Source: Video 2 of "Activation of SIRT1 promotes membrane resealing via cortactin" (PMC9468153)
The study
The authors injure the plasma membrane of cultured cells and isolated mouse muscle fibres with a laser, film the response, and test the roles of the deacetylase SIRT1, its activator resveratrol and the actin-binding protein cortactin.

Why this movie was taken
It shows C2C12 mouse myoblasts pretreated with resveratrol (50 µM for 12 h in the results; the methods say 30 µM); a companion movie shows vehicle (DMSO) cells. Green is FM 1-43, a membrane-impermeable fluorescent dye in the medium, used to monitor dye entry into injured cells. Single panel, confocal, 100x objective. By the general protocol, images were taken every 5 s for 20 s before injury, during or after a 20 s series of 405 nm pulses on a 1 x 1 µm area, then every 5 s for 4 min. Injury sites were chosen near the middle of a concave free cell edge; no mark, clock or scale bar is visible in the frames supplied, so the exact site and frame of injury are unsure.

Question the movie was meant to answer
After a laser injury in resveratrol-treated myoblasts, does FM 1-43 fluorescence change, and if so where, when and how much?

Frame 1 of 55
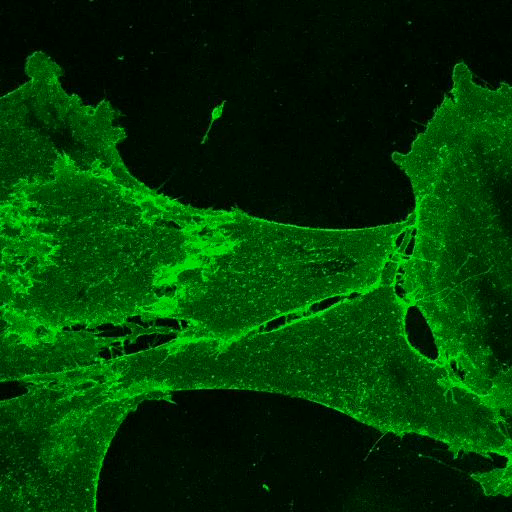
Several resveratrol-treated C2C12 myoblasts lie spread and touching, each enclosed by a plasma membrane that keeps millimolar extracellular Ca2+ out of its cytosol. FM 1-43 fluoresces weakly in water and strongly once inserted in lipid, so from outside it reports mainly the outer leaflet; through a hole it would reach the abundant internal membranes and light them up. In other cells, Ca2+ entering a wound triggers vesicle fusion, annexin assembly and actin remodelling, which close or shed the damaged membrane within seconds to minutes. Dye accumulation therefore measures how long a wound leaks, and the experiment asks how much accumulates when SIRT1 has been pre-activated by resveratrol.

For now the cells look intact: FM 1-43 outlines the free edges and thin bridges spanning the gaps between neighbours, while the cell bodies carry only a dim, speckled signal with no focal bright patch at either smooth concave edge. That dim signal is probably surface membrane near the coverslip, with puncta that may be pits or endocytosed vesicles. The brightest, ragged bands follow cell-cell borders, where overlapping, folded lamellae probably stack several membranes; they are present before any visible wound response and should not be read as dye entry. The arched edges probably span adhesions under actomyosin tension.

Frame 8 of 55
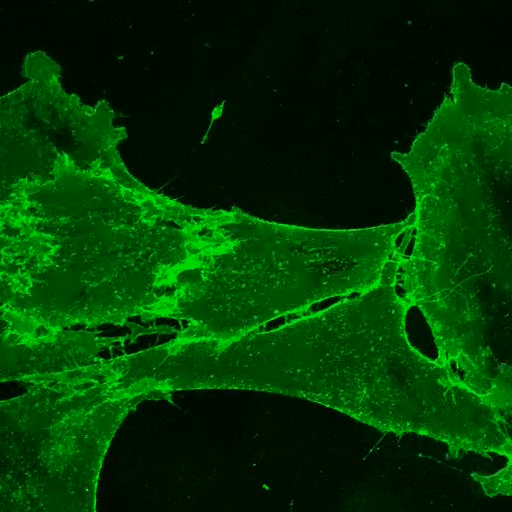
The central myoblast loses its barrier in this interval: FM 1-43 starts to brighten just inside the middle of its upper concave edge. Through frame 5 that cortex is steady, so the 20 s baseline fits frames 1–5 at 5 s each. At frame 6 the cytoplasm just behind it dims by about a tenth, which may be bleaching by the laser or video compression. By frame 7 a thin sliver under the membrane is about 15% brighter than baseline, and by frame 8 about 25%, while the opposite cell's concave edge does not change. Dye has probably entered through a small hole and begun binding membranes directly beneath it; the rise is still easy to miss by eye, but it is local and grows from frame to frame.

The arched edge neither retracts nor bulges, so the cortex and adhesions that probably hold it under tension survive the hit, and the bridges between neighbours persist. Loss of fine speckle also occurs in uninjured cells whose mean signal stays level, so it is probably compression and should not be read as vesicles being consumed for repair.

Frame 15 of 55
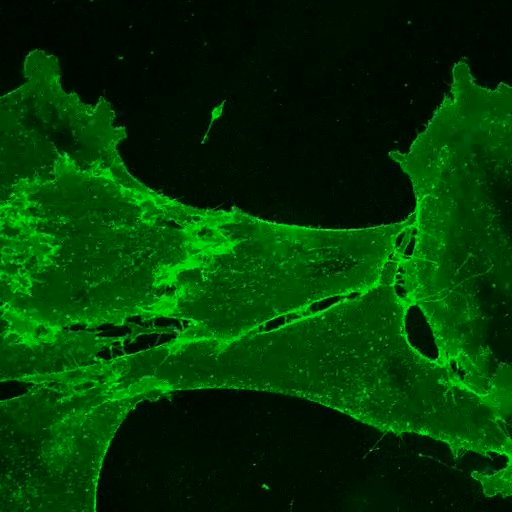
The central myoblast keeps taking in dye at the wound, and the pace is already changing. FM 1-43 in the cortical band rises to about 40% above baseline by frame 10, then nearly stalls, reaching only about 46% by frame 15. Meanwhile the haze just behind the band keeps brightening and widening, while the cytoplasm behind the opposite cell's concave edge stays dim. A fast start followed by a slower phase would result if the hole narrowed within tens of seconds of opening; in other mammalian cells resealing usually takes 10–45 s (PMC6802926). Filling of the nearest membranes would also slow the band while dye spreads to those behind, so closure is not shown.

The dye stays a local, graded patch and most of the cell body is unchanged. The arched edge stays continuous and does not recoil, so its cortex is still holding tension. The neighbouring cell slightly extends its upper lobe and a small side protrusion, probably ordinary actin-driven edge activity since it lies far from the wound.

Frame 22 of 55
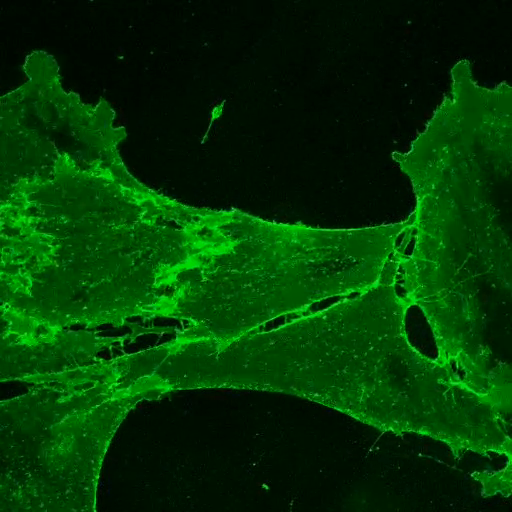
The central myoblast goes through a second rise at the wound, and this one is accompanied by remodelling of the edge. FM 1-43 in the cortical band climbs from about 46% to 63% above baseline, fastest over the first two or three frames, and the haze behind it strengthens more slowly. At the same time the stretch of edge over the patch, smooth before, begins to bear tiny projections, while the arc beside it stays smooth. The rest of the cell and its neighbours barely change in dye signal, so entry remains local.

Local actin assembly, perhaps with cortactin and Arp2/3, could push these projections out; membrane added by vesicle fusion or being shed could look similar. Folding would stack stained membrane, and since the renewed brightening coincides with the first projections, part of it may be surface remodelling rather than fresh dye entry. Dye already inside can also keep binding membranes, so the rise does not prove that the hole is still open.

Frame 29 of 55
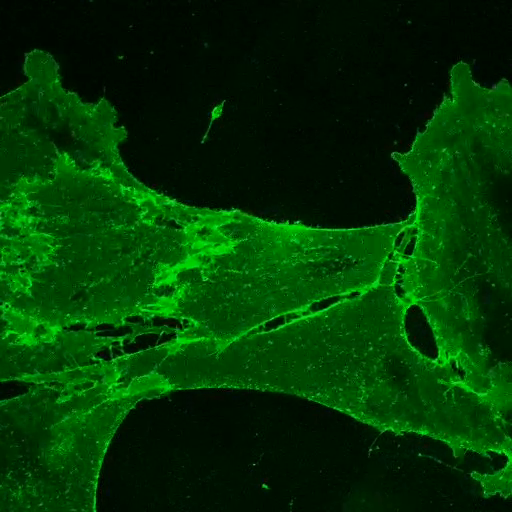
The central myoblast's dye gain is slowing towards a plateau. Over about 35 s at the stated rate, FM 1-43 in the cortical band rises only from about 63% to 71% above baseline, and the haze behind and beside it gains by a similarly small amount, so the faint margin of the patch widens while its centre hardly brightens. A third of the way across the cell the signal is only about a tenth above baseline. A wide-open hole would probably have stained internal membranes progressively and strongly inward, so any leak now appears small or already restricted. Dye binding, vesicles gathering at the site and folded surface membrane could all contribute to what is still being added.

The tiny projections on this same stretch grow into clustered tufts, while the arc beside them stays smooth and taut. This gradual, confined growth fits local actin assembly pushing membrane outward, possibly with cortactin, or excess membrane being everted for shedding; no fragment is clearly released. FM 1-43 marks only membrane, so neither actin nor cortactin is shown directly.

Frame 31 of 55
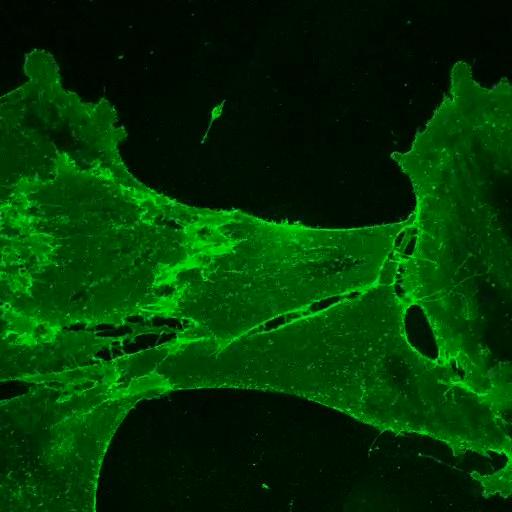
The central myoblast holds its response steady at the probable injury site over these two frames (about 10 s at 5 s per frame). FM 1-43 stays concentrated in the band beneath the upper concave edge, with no clear gain in brightness and no advance of the haze into the cell body. So short a plateau fits a leak that is sealed or very small, but slow entry would also be hard to see in 10 s, so it does not show that the hole has closed.

The tufts on this stretch persist and stand slightly more distinct from the edge, though this is barely more than frame-to-frame flicker. Their staying attached favours protrusions supported from within, probably by actin, over membrane being rapidly shed, but does not rule out slower shedding. The adjoining arc remains taut and the neighbours are unchanged, so the response is still confined to one patch of cortex.

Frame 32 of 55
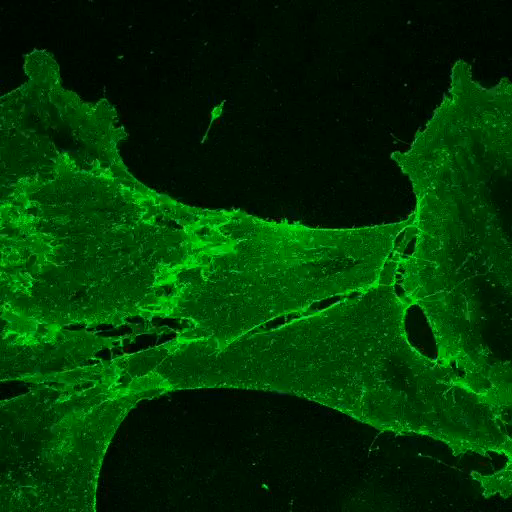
The central myoblast does not visibly change its response over this single step, about 5 s at the stated rate. FM 1-43 stays concentrated in the band beneath the upper concave edge, the tufts remain attached there, and the arc beside them is still smooth and taut. The plateau therefore extends slightly, which fits a restricted or sealed leak but is too brief to show closure.

Fine speckle sharpens at once across all the cells, injured or not. Vesicle traffic or dye entry would not switch on simultaneously in separate cells, so this is probably a video-compression refresh; it supports the earlier view that the fading speckle was not vesicles being consumed. The same refresh may explain why a hair-like process now shows beside the right-hand neighbour's side protrusion. It could be a thin filopodium or retraction fibre, but it lies far from the probable wound and one frame cannot show that it has just grown.

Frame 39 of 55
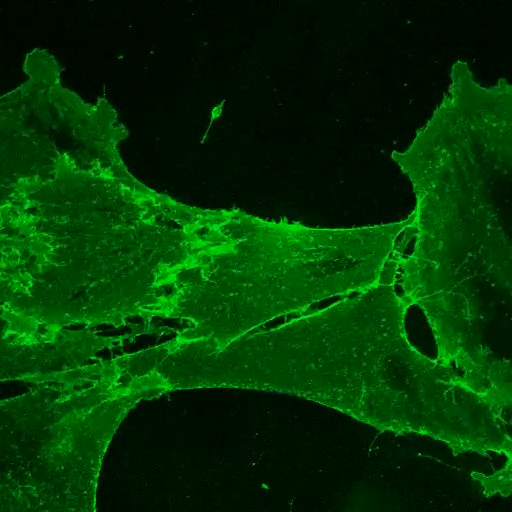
The central myoblast's dye signal stays on its plateau. Over about 35 s, if frames are 5 s apart, FM 1-43 in the band beneath the upper concave edge remains about 70% above baseline, changing by only one or two percent, and the haze behind it does not advance; only its edge along the cortex creeps slightly sideways. In a laser assay on other myoblasts, a plateau of this dye is taken as successful repair and unabated rise as failure (PMC7432481). The plateau here therefore favours a sealed or tightly restricted wound, although saturation of the nearby membranes could also hold the signal flat.

The tufts keep changing while the dye does not: they become slightly taller and more finger-like and stay attached, which favours support by actin over rapid shedding, with cortactin's involvement still a guess. Remodelling of the surface thus outlasts the measurable dye entry. The flanking arc remains taut.

The hair-like process beside the right-hand neighbour disappears at the first step of this interval, so it was a single-frame appearance, perhaps a fibre moving through the focal plane.

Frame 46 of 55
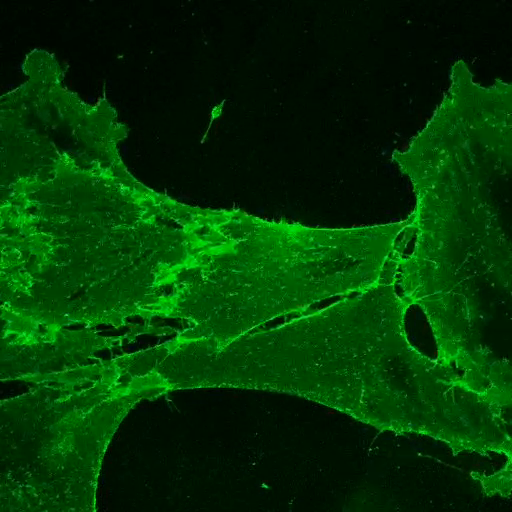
The central myoblast still holds FM 1-43 only at the wound, where the brightest core behind the tufts enlarges slightly while the surrounding haze stays where it was. Over about 35 s at the stated rate, the cortical band edges up from about 71% to 76% above baseline, its highest level, with no measurable advance into the cell body. A core that grows without its haze spreading fits stained membrane collecting or folding at the cortex, or dye already inside binding more membrane, better than substantial new entry; a trickle of leakage cannot be excluded.

The tufts stop lengthening and look somewhat shorter and less distinct, though they remain attached beside a taut arc. Their actin support may be turning over, or the membrane may be folding back; compression makes a true retraction uncertain.

Fine spikes also lengthen away from this site, at the left neighbour's margin and near the lower cell's concave edge. Filopodium-like growth is therefore not unique to the wound; the clustering of tufts beside the dye patch is the more telling feature.

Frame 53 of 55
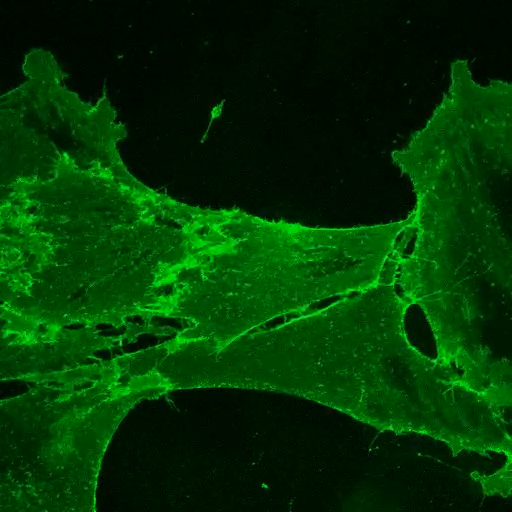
The central myoblast has settled into a late, confined state: FM 1-43 stays in a compact patch against the cortex at the wound and, over about 35 s at the stated rate, dims very slightly instead of gaining. The cortical band slips from about 76% to 72% above baseline and the haze just behind it falls by a similar amount. With dye presumably still outside, net entry has effectively stopped, so a resealed or very restricted leak is the simplest reading; mild bleaching, loss of stained membrane or a small focus change could explain the dip, and saturation of nearby membrane could also flatten the signal.

The tufts shrink further to shorter, blunter stubs along the same stretch, making their earlier shortening more convincing. No fragment is seen leaving, so folding back as their supporting actin disassembles seems likelier than shedding, but FM 1-43 cannot show this. The flanking arc stays taut and the deeper cytoplasm dim, so any damage has remained local, without cell-wide dye loading or collapse of the edge.

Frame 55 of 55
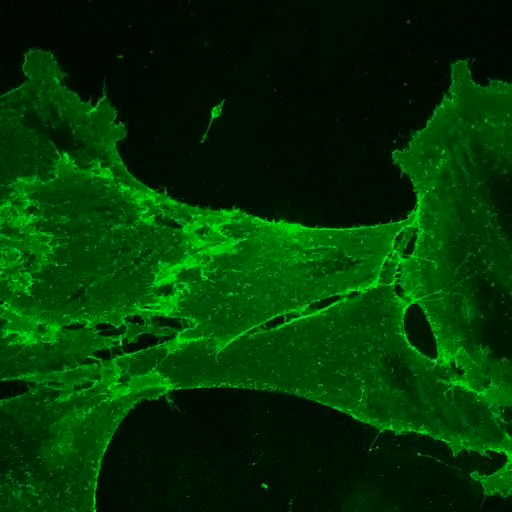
The central myoblast ends the movie in the same confined state, with no change beyond frame-to-frame flicker over these last two steps (about 10 s at the stated rate). FM 1-43 stays in the compact patch against the cortex at the wound, short stubs remain where the tufts stood, and the flanking edge is still taut.

Across the movie, then, this resveratrol-treated cell gained a local FM 1-43 signal that started abruptly around frames 6–7, made over half of its final cortical gain by frame 10, and was essentially level from about frame 29. The band beneath the edge ends about 70% above baseline, while a third of the way across the cell the gain is only about 16%. That pattern fits a small wound that was restricted or resealed within about two minutes, with cortical remodelling outlasting it. The plateau alone does not prove closure, because binding saturation could also flatten the signal, and part of the brightness may be folded surface membrane. Whether SIRT1 activation or cortactin limited entry cannot be judged from this one cell; it needs the vehicle movie and measurements across many cells.

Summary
Each myoblast's plasma membrane keeps Ca2+ and FM 1-43 out of its cytosol. A wound admits both: in other cells Ca2+ triggers repair, while the dye fluoresces on internal membranes until entry stops. Times assume 5 s per frame from frame 1. For frames 1–5 (0–20 s) the central cell's barrier is steady. At frames 6–7 (25–30 s) dye begins to enter beneath the middle of its upper concave edge. The cortical band is about 40% above baseline by frame 10 (45 s), over half of its final gain, then slows. From frames 15 to 22 (70–105 s) it rises again, to about 63%, as the edge over it sprouts tiny projections. It levels at about 71% by frame 29 (140 s), stays between 69% and 76% thereafter, and dips slightly at the end. The projections grow into tufts until about frame 39 (190 s), then shorten. A small wound that was restricted or resealed, with longer-lasting cortical remodelling, fits best.

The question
FM 1-43 fluorescence does rise, in one place: just inside the central myoblast's upper concave edge. It is flat in frames 1–5, detectable by frame 7, rises fast to frame 10 and more slowly to about frame 29, then is nearly level. The cortical band ends about 70% above baseline, but a third of the way across the cell the gain is only about 16%, and the neighbours do not load with dye. In the companion vehicle cell the signal starts at the same frames but spreads deep into the cell; by frame 30 its stained area is about 2.6 times larger at the same threshold. That agrees with resveratrol limiting entry, but it is one cell of each, injury sizes and image scales may differ, and the video is compressed. The plateau does not prove closure, folded surface membrane may contribute, and replicates are needed.

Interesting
1. The central cell grows tufts beside the dye patch (from about frame 16 to 39) that later shorten to stubs, while the adjoining arc stays smooth. They keep growing after dye entry has levelled off, so they may belong to a later regeneration phase; in other cells excising damaged membrane needs local F-actin assembly (PMC6802926). Membrane folds are also possible. I am confident of the growth and its timing, moderately of the shortening, and unsure of the cause. Test: image F-actin and cortactin with FM 1-43, with Arp2/3 inhibition and cortactin knockdown.

2. Fine spikes also lengthen on the left neighbour and near the lower cell's concave edge (frame 46). The latter already bore a spike in frames 1–8, which withdrew and later regrew, so spontaneous activity is likelier than a wound signal such as ATP. Low confidence in any link. Test: count spikes in unlasered fields and with apyrase.

3. The slit between the central and lower cells narrows to about half its area, and the oval gap beside the right neighbour by about a fifth, but other gaps do not shrink. The narrowing starts before the injury and continues steadily, so ordinary spreading is likelier than a wound response; focus drift could contribute. Moderate confidence. Test: z-stacks with a membrane marker, with and without injury.

